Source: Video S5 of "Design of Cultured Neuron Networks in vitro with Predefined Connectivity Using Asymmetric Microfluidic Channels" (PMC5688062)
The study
The authors plate dissociated hippocampal neurons from embryonic (E18) mice in two chambers, called Source and Target, of a PDMS chip. The chambers are joined by microchannels made of repeated asymmetric segments ("Zig-zag", "Spines" or "Triangle"). They compare how neurites behave in the different shapes, which were designed to favour growth from Source to Target.

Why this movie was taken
It is the example for the "Spines" shape. It is label-free phase contrast (×20 objective), with no fluorescent marker and no drug treatment. One channel runs horizontally between the chambers at the left and right edges; Source is probably left and Target right, as in the related figure. Bright outlines are channel walls. Segments narrow to bottlenecks (nominally 5 µm wide) and have lateral trap structures. Channels are about 600 µm long. Images were acquired every 20 min in a series that began 24 h after plating and ended after 10 days of development; the exact period of this movie is not stated and no clock is visible.

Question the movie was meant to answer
From which ends do neurites enter a Spine-shaped channel, what paths do they take, and what happens at the traps and bottlenecks?

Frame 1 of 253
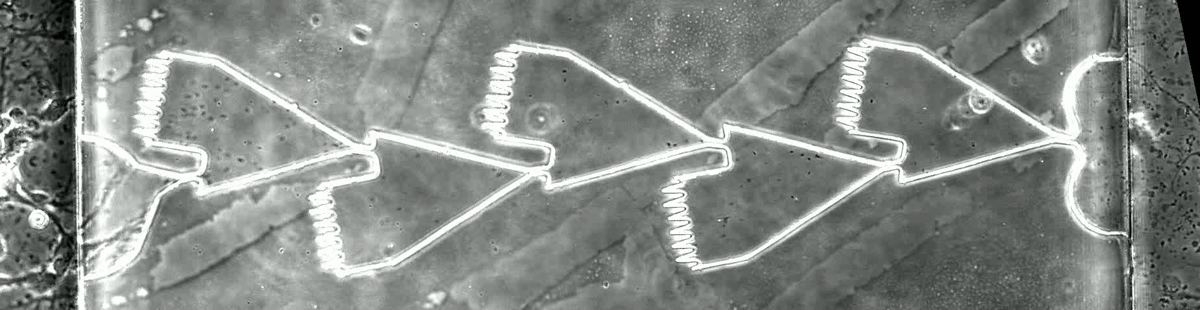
Dissociated hippocampal neurons regrow axons and dendrites in the two chambers, and the channel is a test of how those neurites navigate. At each tip, a growth cone extends actin-rich protrusions, grips the substrate and pulls forward while microtubules fill in the shaft behind. Because the shaft resists bending, neurites in other confined cultures tend to follow walls and to leave them at sharp corners. Each segment here tapers toward the presumed Target, so a neurite from Source should be funnelled through the bottleneck. One coming the other way should be led along the diverging walls into the serrated pockets and hooked recesses, where it may stall or turn back.

At this point the Source culture is already established: somata and thick, probably bundled processes lie against the entrance, and several processes have crossed into the entry funnel. Some run close to its lower wall toward the first bottleneck, as edge-following would predict. Phase contrast cannot tell axons from dendrites, though axons are the likelier long-range explorers. I can make out no neurite in the segments beyond, though a thin one against the bright walls could be missed. Some cellular material lies near the opposite mouth, but no clear entry is visible from that end.

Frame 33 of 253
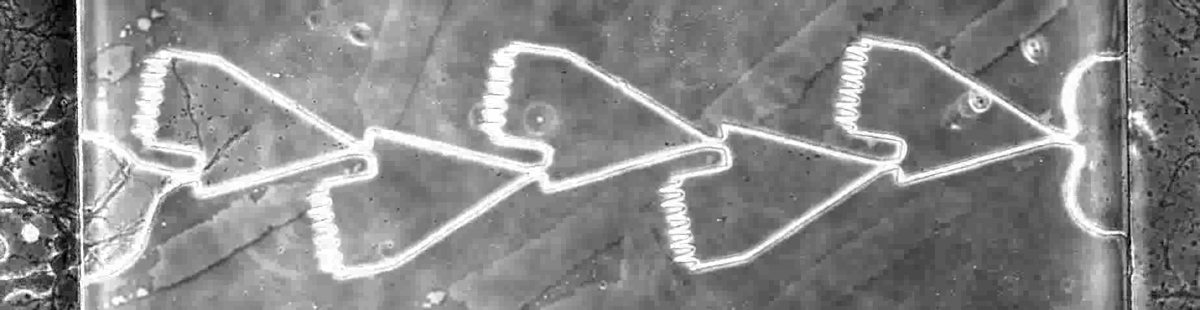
Source neurites have passed the first bottleneck and are now exploring the first segment. They appear there fairly abruptly about midway through this interval, then change little, so a fast advance gives way to a pause. On leaving the constriction they separate: one runs obliquely forward across the open floor toward the upper wall, and another bends back toward the serrated pocket on the Source side. The forward path roughly continues the slope of the funnel's lower wall, as expected if a stiff shaft keeps its heading when the wall ends at a corner. The backward one shows that a trap can also catch a neurite growing in the favoured direction. It may be a branch or a separate axon; the throat is too bright to tell.

In the entry funnel, processes crossing to the upper wall have become more distinct, probably as later neurites fasciculate along earlier ones. I see no neurite beyond the first segment, nor any entry from Target.

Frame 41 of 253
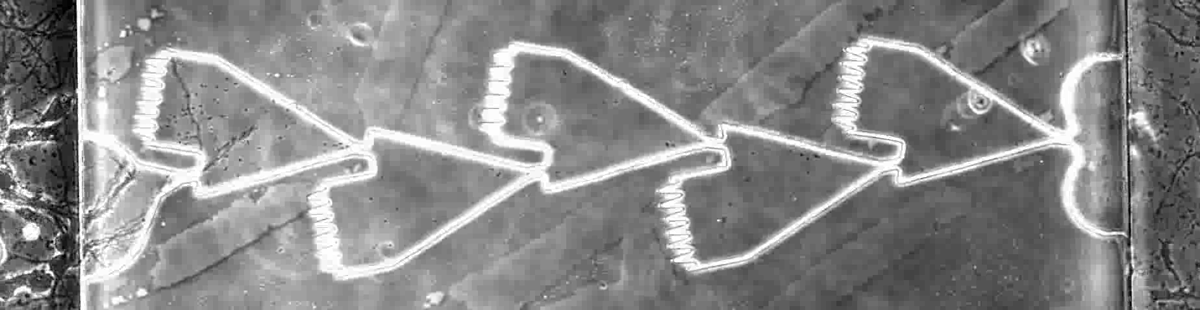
The first-segment neurites are holding their ground, while most of the visible activity is behind them, in the Source culture. The forward process still runs obliquely across the floor and looks somewhat thicker and more branched near its leading end, probably as its growth cone splays or followers join it, though the gain is small. The neurite in the serrated pocket keeps its course without escaping or retracting, so the trap is at least delaying it.

In the entry funnel, a looped process beside the entrance disappears, and the strands along the lower wall become straighter and more distinct. Growth-cone pulling and adhesion between neurites could straighten and bundle them this way. Just outside, a broad, granular cell sheet bunches up, then spreads into a smooth-edged band toward the entrance. That fast, lamella-like remodelling suggests a glial cell, which embryonic hippocampal cultures often contain, but phase contrast cannot confirm its identity.

I see no neurite past the second bottleneck and no Target entry.

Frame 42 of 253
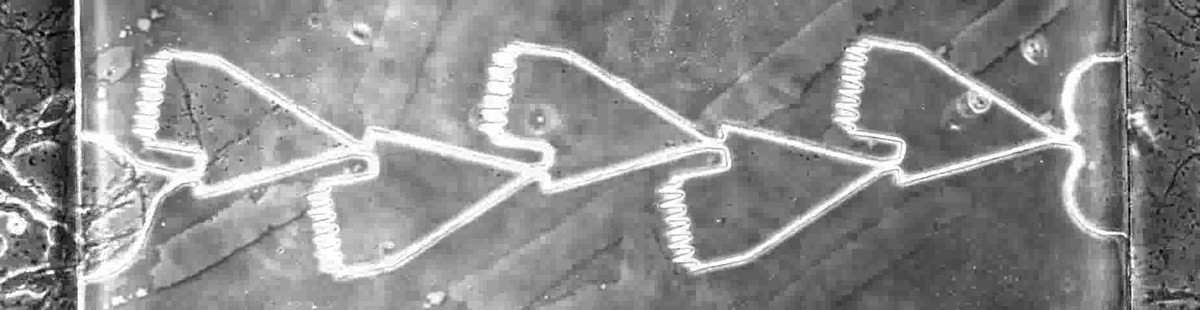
The leading Source neurite has reached the upper wall of the first segment, while the neurites behind it in the entry funnel rearrange. The forward process ended in mid-floor one frame earlier; now a thin extension carries it nearly 20 µm farther, to the edge of that wall (taking the nominal channel length), and it stays there in the next frames of the same path. In the funnel, the bundle crossing toward the upper wall loosens into strands that fan out near the bottleneck, and a thin strand spans from its tip region toward the lower wall. Axon shafts in other cultures zip and unzip as adhesion competes with tension (PMC5478281), so this is probably a shift in that balance, with the cross-strand perhaps a new branch or a pulled-out shaft.

Outside, the smooth-edged band bends and draws back toward a bright, compact body, while the cord below it thickens and a rounded cell shifts slightly; these cells may be tugging on the strands. So much change in one frame points to a gap in acquisition, so I would not infer speed.

The trapped neurite holds its position, and I see no Target entry.

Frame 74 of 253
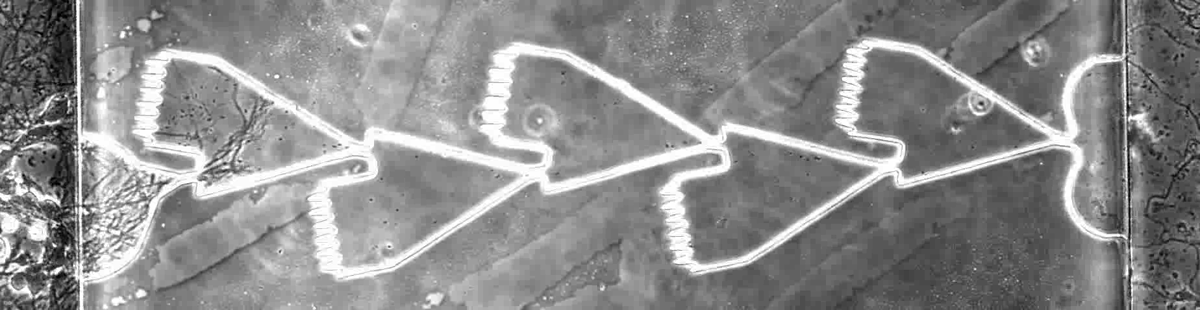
Source neurites are now invading in numbers. The entry funnel fills first, its few separate strands becoming a dense mesh over roughly the first half of the interval and thickening further afterwards. This continuing gain, unlike the earlier rearrangement, points to new growth and branching, probably with followers using established shafts as an adhesive track. Glial processes could contribute to the mesh.

Beyond the bottleneck, the oblique process that already touches the upper wall sends off a second branch toward that wall. Then, past mid-interval, a splay of fresh processes emerges from the throat beside its base and thickens it into a broad, branched bundle. This second wave lags behind the filling of the funnel, consistent with the narrow throat limiting how many neurites pass. I see none in the second segment. The neurite in the serrated pocket becomes thinner and broken, probably as it withdraws or loses followers, while a short separate process appears along the arm of the hook and ends at the lowest tooth. The forward route therefore gains far more growth than the trap.

Target neurites spread in their own chamber up to the channel edge, and a faint, short process just inside the lower corner of the mouth may be a first attempt to enter.

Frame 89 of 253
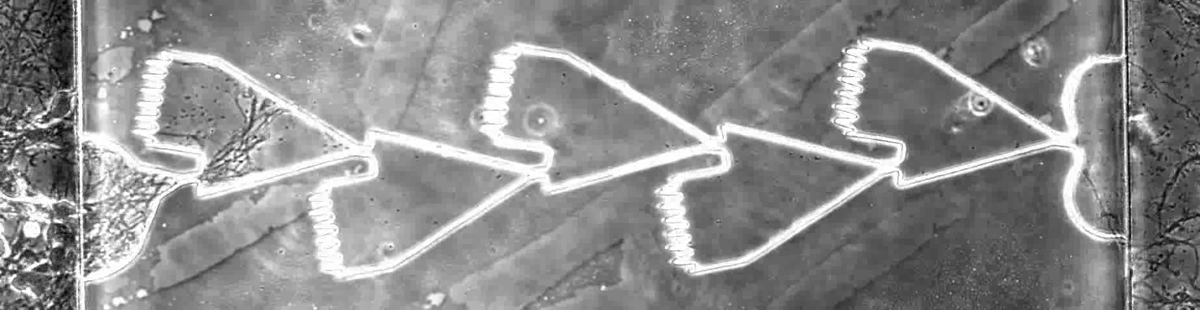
Target neurites now enter the channel mouth, while Source neurites consolidate ground already taken. About a quarter of the way through the interval, a fine process becomes visible running from the lower corner of the Target mouth, where a neurite has reached the chamber edge, almost to the last throat. It persists and thickens slightly, so it is an established neurite rather than a passing filopodium. It has not visibly passed the throat.

At the other end, growth beyond the first segment has stalled or is too fine to see. In the entry funnel the last sparse area, beside the upper wall, fills in with a finer mesh; the dense lower part keeps its texture while individual strands shift, as expected if branching and fasciculation continue among adherent, tensioned shafts. The forward bundle in the first segment becomes broader and denser and sends several branches up to the upper wall. Its neurites may now be starting along that wall, but the bright edge would hide them. The neurite that had turned back into the serrated pocket fades from view, probably by withdrawing, although the short process along the hook arm remains. I see none in the second segment.

In the Source culture, a rounded, phase-bright cell shifts back and forth below the entrance without entering; it may be loosely attached or dying.

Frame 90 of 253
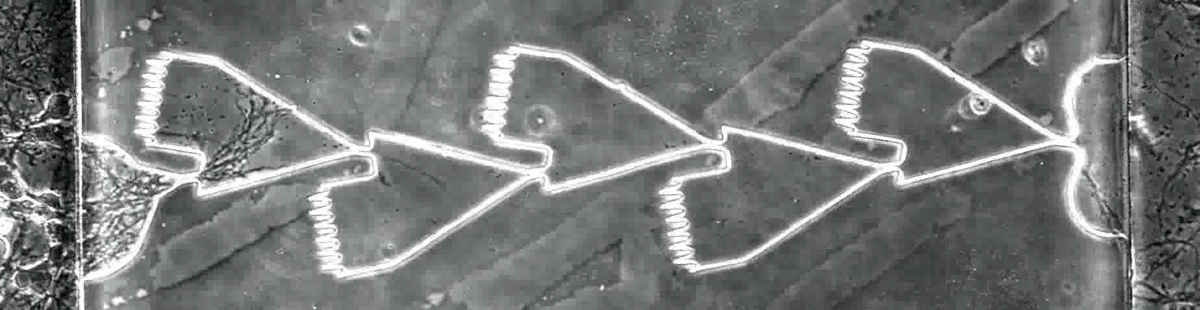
Source neurites have probably passed the second bottleneck: two processes now lie in the second segment, where the floor was clear one frame earlier. A short, dark one hugs the rounded corner and slants toward the open floor; a longer, thinner one runs almost straight from near the throat obliquely forward across the floor. They diverge from about the same exit, much as the first two neurites did in the first segment. Pioneers probably followed the upper wall, hidden by its bright edge, and fanned out when it ended. No shaft is visible within the throat, so the connection is inferred.

In the first segment, the forward bundle has become a broader, finely branched fan, and a thin neurite extends farther along the lower wall, so followers are using both walls as guides. The whole field changes in contrast and focus at this frame and somata outside have moved, so it probably spans an acquisition gap, and I would not read a growth rate from it. The funnel mesh persists. In the Target mouth, a second strand now lies beside the first, so entry from that end continues, though I see nothing yet beyond the last throat.

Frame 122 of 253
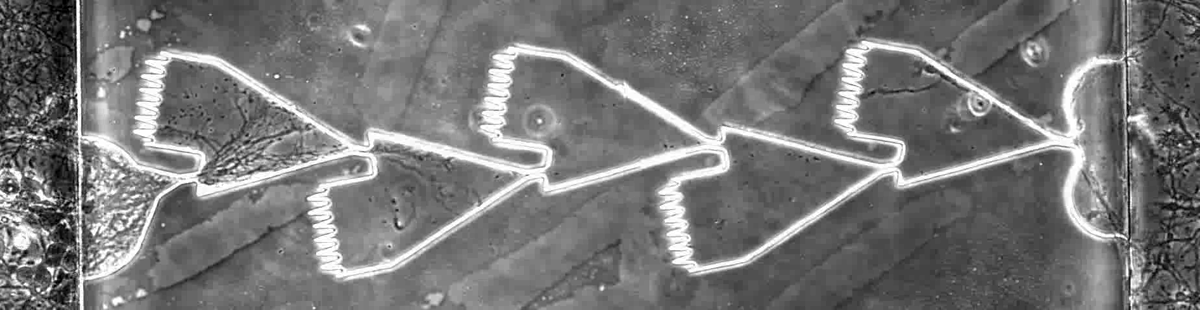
The Target pioneer has passed the last throat and gone where the shape should send it: into a trap. Early on, a dark process appears just inside the throat and lengthens along the upper wall of the adjoining segment, so its connection to the Target mouth is nearly continuous. About midway, a branch turns off the wall and crosses to the serrated pocket, covering some 40 µm in about 80 min (taking the nominal channel length and frame interval), and there it stops. It leaves before the wall bends and turns clearly away from it, so a missed corner does not explain the exit; a second, thicker branch stays on the wall. The growth cone may have split, with each half taking a different adhesion.

Source neurites strengthen their hold on the second segment. The short process by the corner lengthens obliquely across the floor and ends in a hooked tip, perhaps a turning growth cone; the straight one spreads toward the far wall. A later and broader bundle then advances close to the upper wall toward the third bottleneck, so mass again follows the pioneers. Behind them, the first-segment fan thickens toward the second throat, probably as followers join. I see no Source neurite in the third segment.

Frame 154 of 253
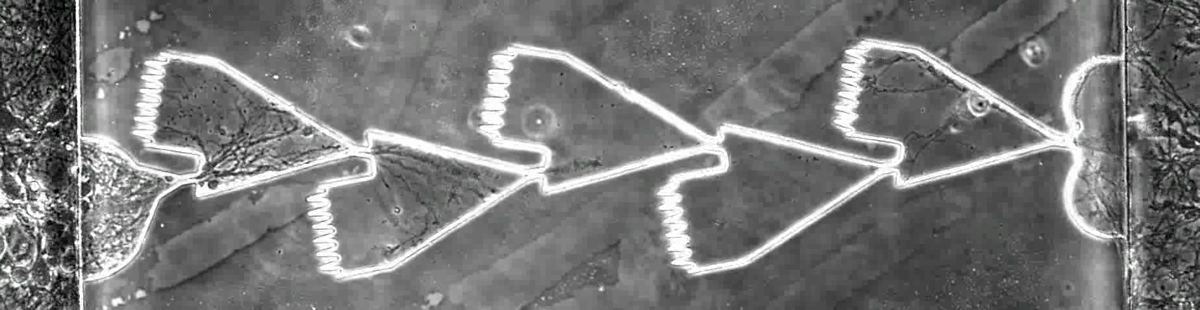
Source neurites have now crossed the third bottleneck, so forward invasion continues one segment at a time. About midway, a short dark process with a splayed tip emerges into the third segment, then extends only slowly, parallel to its lower wall. In the second segment, the hooked process fades early, probably by withdrawing or being reabsorbed, while new strands spread across the floor. One of these curves round at the lower wall and grows back along it toward the serrated pocket, so this trap too catches Source growth.

At the Target end, the neurite in the serrated pocket bends and branches near the teeth instead of emerging, suggesting that the trap redirects its growth cones locally. Early on, a second process crosses the same segment to the hooked recess, loops there and reaches the step beside the fifth throat. A branch then leaves the loop and grows back toward Target, about 25 µm in some 80 min, before stalling. This turning-back is what the hook was designed to produce, although another tip stays beside the throat. I see no Target neurite beyond that bottleneck.

The entry-funnel mesh shifts without clear net gain.

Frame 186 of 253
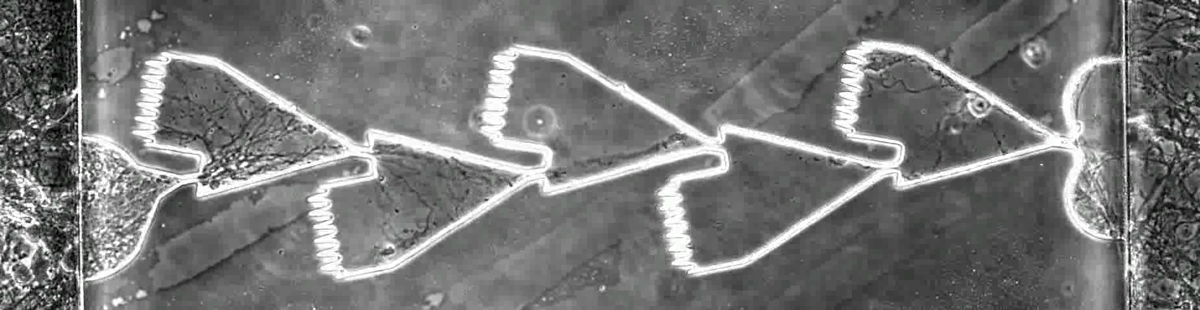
A Target neurite has crossed the fifth bottleneck against the intended direction. At the very start of the interval a dark tip emerges from that throat into the fourth segment, moves about 20 µm toward Source along the upper wall in roughly an hour, then creeps only a few micrometres more. Nothing lies between it and the fourth throat, where Source growth has not yet arrived, so a Target origin is very likely. It probably comes from the process that had reached the step beside the throat: a hook that turns one branch back can still leave another tip close to the opening.

Source neurites turn their foothold in the third segment into a continuous route. The splayed tip advances along the lower wall in the first half, its shaft thickens, and it ends in a swelling some 15–20 µm short of the fourth throat, where it stalls.

In the second segment, a thick process appears on the open floor, curves and then disappears, so exploratory branches turn over, while the strand growing back toward the serrated pocket persists.

In the Target segment, the branch that had turned back fades early. The neurite near the teeth becomes wavier, the crossing toward the recess grows less continuous, and a new process crosses from the upper to the lower wall nearer the Target throat. In the mouth, the lower part fills with a fine mesh.

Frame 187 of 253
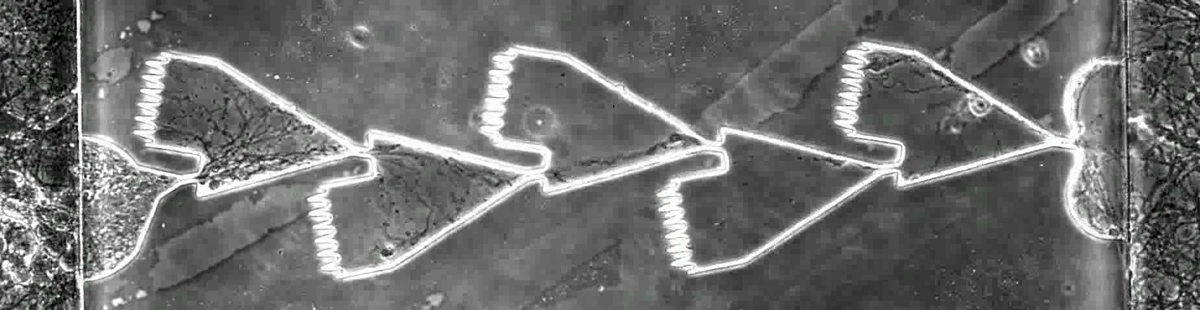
The neurites in the channel keep their routes while the cells outside rearrange. Source somata and bright processes beside the entrance shift, and the Target chamber changes as well. In the entry funnel, some fine diagonal strands give way to a more granular texture, but the mesh keeps about the same density and overall direction, so this is partly a matter of focus and I would not read it as loss of bundles. So broad a change in one frame suggests an acquisition gap, and I would not infer speed.

Beyond the first bottleneck, the branched fan, the swollen-ended strand along the third segment's lower wall and the Target neurite beside the upper wall of the fourth all persist, probably because adhesion to wall and floor shields them from this upheaval. Other Target neurites remain near the serrated pocket and the Target throat. I see no new bottleneck crossing from either side.

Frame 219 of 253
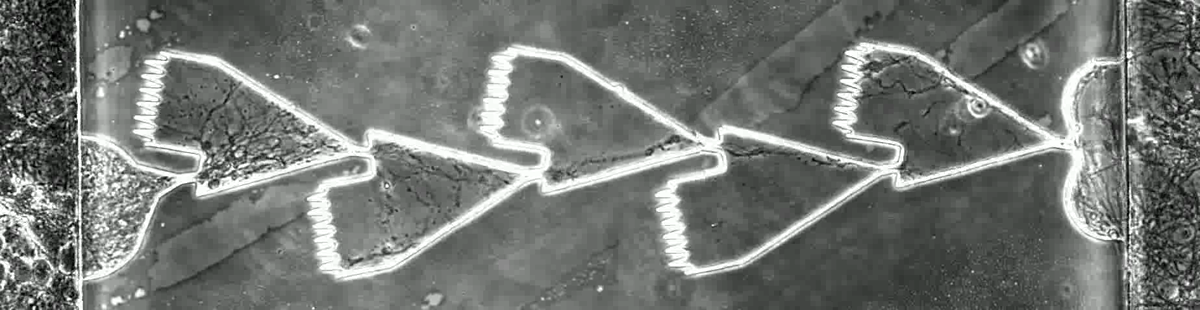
Source neurites have crossed the fourth bottleneck and met the ground held by the Target neurite. A faint strand first appears just beyond the fourth throat in the early part of the interval, then lengthens across the corner of the fourth segment to its upper wall. Later it is joined by thicker strands, and together they reach the wall pieces left by the neurite that came through the fifth throat. The two populations now overlap along this wall, though phase contrast cannot show whether the shafts touch or form contacts. In the third segment, the swelling near the throat flattens about when the thicker strands appear beyond it, perhaps because a stalled growth cone has moved on or followers have passed it.

In the second segment, the strand that had grown back along the lower wall thickens and reaches the serrated corner, so Source neurites continue to fill a trap even as others go forward.

In the Target segment, the neurites by the pocket become thicker and wavier, suggesting local branching or bundling rather than escape. About midway, a separate tip advances from the upper-wall side across the floor toward the hook, then stops in the open between the pocket and the recess.

The entry-funnel mesh shifts without clear net gain.

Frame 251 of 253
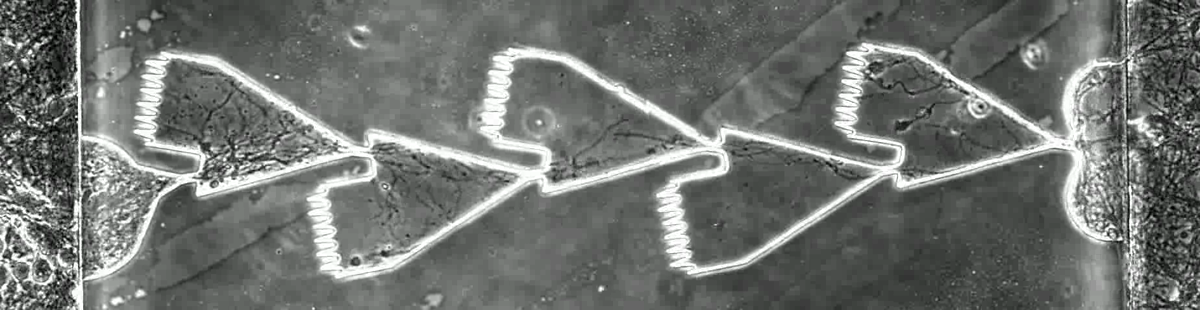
A neurite from the Source side now crosses the fifth bottleneck and runs nearly the whole last segment. In the fourth segment, the wall strand grows a dark, splayed tip, which leaves the upper wall, crosses to the lower one and reaches the fifth throat. It emerges at once on the Target side as a branched tip and follows the lower wall, advancing about 37 µm in an hour, close to the Target throat. Its tip can be followed up to and out of the throat, so its direction is clear. A Source origin is most likely, although a Target neurite already in the fourth segment could have turned back.

In the third segment, a process grows backward from near the fourth throat while another rises from the lower-wall neurites. Their tips meet in an arch, then part again, and the second continues toward the upper wall. Growth cones may thus have touched without forming a stable bundle.

Between the serrated pocket and the hooked recess, the tip that had stopped there swells and barely moves. It connects back toward the Target side.

The first-segment fan coarsens into thicker branches, probably by fasciculation. In the second, the strand at the serrated corner shortens into dark clumps, perhaps through local retraction.

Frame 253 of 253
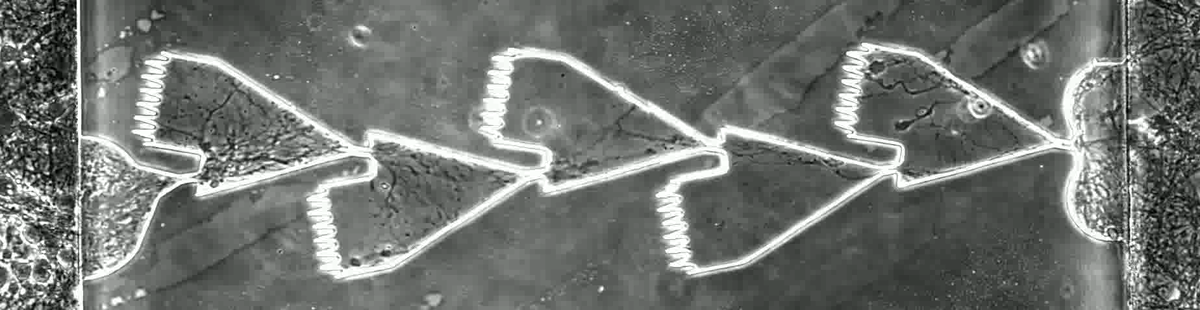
The neurites are mostly holding their routes, with local rearrangement and no clear new crossing. The main change is in the third segment: the lower part of the oblique process that rose from the lower-wall neurites fades, while its upper part, at the upper wall, now joins the process from the fourth throat as a fork. Contact between the two followed by loss or detachment of one shaft would explain this, as zippering of one onto the other would.

In the second segment, fine branches give way to shorter, thicker strands, probably through bundling and local retraction, although contrast shifts too. Source somata beside the entrance shift again without reaching the channel.

The swollen-ended neurite in the Target segment still does not advance. The strand along the lower wall of that segment persists from the fifth throat almost to the last one, so Source growth has probably traversed the channel step by step, while Target growth has passed one internal bottleneck. The two now share the fourth and fifth segments. Whether the new arrival has entered the Target mouth is hidden by the bright throat and the mesh beyond it.

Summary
Growth cones pull stiff neurite shafts through the channel. Walls and corners steer the pioneers, and followers probably thicken the successful paths by fasciculation. At 20 min per frame, the movie would span about 84 h, but abrupt changes at frames 42, 90 and 187 suggest gaps, so these times are minimum estimates.

Source neurites lay in the entry funnel at frame 1 and crossed the first bottleneck at about frame 17 (~5 h). They filled the funnel by frame 89 (~29 h) and had probably passed the second bottleneck by frame 90 (~30 h), the third by frame 138 (~46 h), the fourth by about frames 194–205 (~64–68 h) and the fifth at about frame 240 (~80 h). Most advances began with one or a few thin processes; the earlier ones were clearly reinforced later, while some exploratory branches disappeared.

Target neurites entered their mouth by about frame 82 (~27 h) and the adjoining segment by frame 94 (~31 h). One reached the serrated pocket by frame 110 (~36 h); others reached the hooked recess. One crossed the fifth bottleneck toward Source at frames 154–155 (~51 h).

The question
The movie answers much of it for this one channel. Neurites enter from both ends, with Source earlier and more abundant. Source neurites cross floors obliquely and follow walls toward successive throats, and most likely traverse all five internal bottlenecks, ending near the Target throat by about frame 250. Bottlenecks let them through in small numbers first, with mass building up later on the far side.

The traps delay Target growth but do not seal the channel. The serrated pocket held Target branches from frame 110 to the end, and at the hooked recess one branch turned back (frames 140–144), yet another neurite passed the neighbouring throat soon afterwards and stalled in the fourth segment. Source and Target strands overlap there from about frame 213. Pockets also catch Source neurites: one in the first segment from about frame 20, which faded by about frame 85, and a strand that grew back into the second pocket (frames 134–219) before clumping. Bright walls hide throats and recesses, origin is inferred from order and direction of appearance, and neither synaptic contact nor channel-wide selectivity can be read from one unlabelled example.

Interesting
1. A Target neurite crossed a bottleneck the wrong way about 13 h or more before Source neurites appeared in the same segment. The hooked recess lies beside the throat, so tips held there may eventually find the opening by random probing. The direction is clear; the cause is a guess. Move the recess away from the throat, or label the two populations differently, and count passages per trapped tip.

2. Advance is stepwise. Growth cones crossed open stretches at about 30–40 µm/h, which would cover the channel in under a day, but the Source front took about 80 h, so pauses dominate. Followers may stabilise pioneers before the next step, or hidden wall growth may only appear to pause. I am fairly confident of the pattern, but not of the mechanism. Label neurons sparsely, image the throats by confocal, and cut pioneers with a laser or block L1/NCAM adhesion.

3. A probable Target process advances across the last segment (frames 202–212), then ends in a swelling that barely moves to frame 253. It could be a paused growth cone or a retraction bulb; I cannot tell. LifeAct and EB3 imaging would separate them: active protrusion and ordered microtubule growth favour a growth cone, disorganised microtubules a bulb.

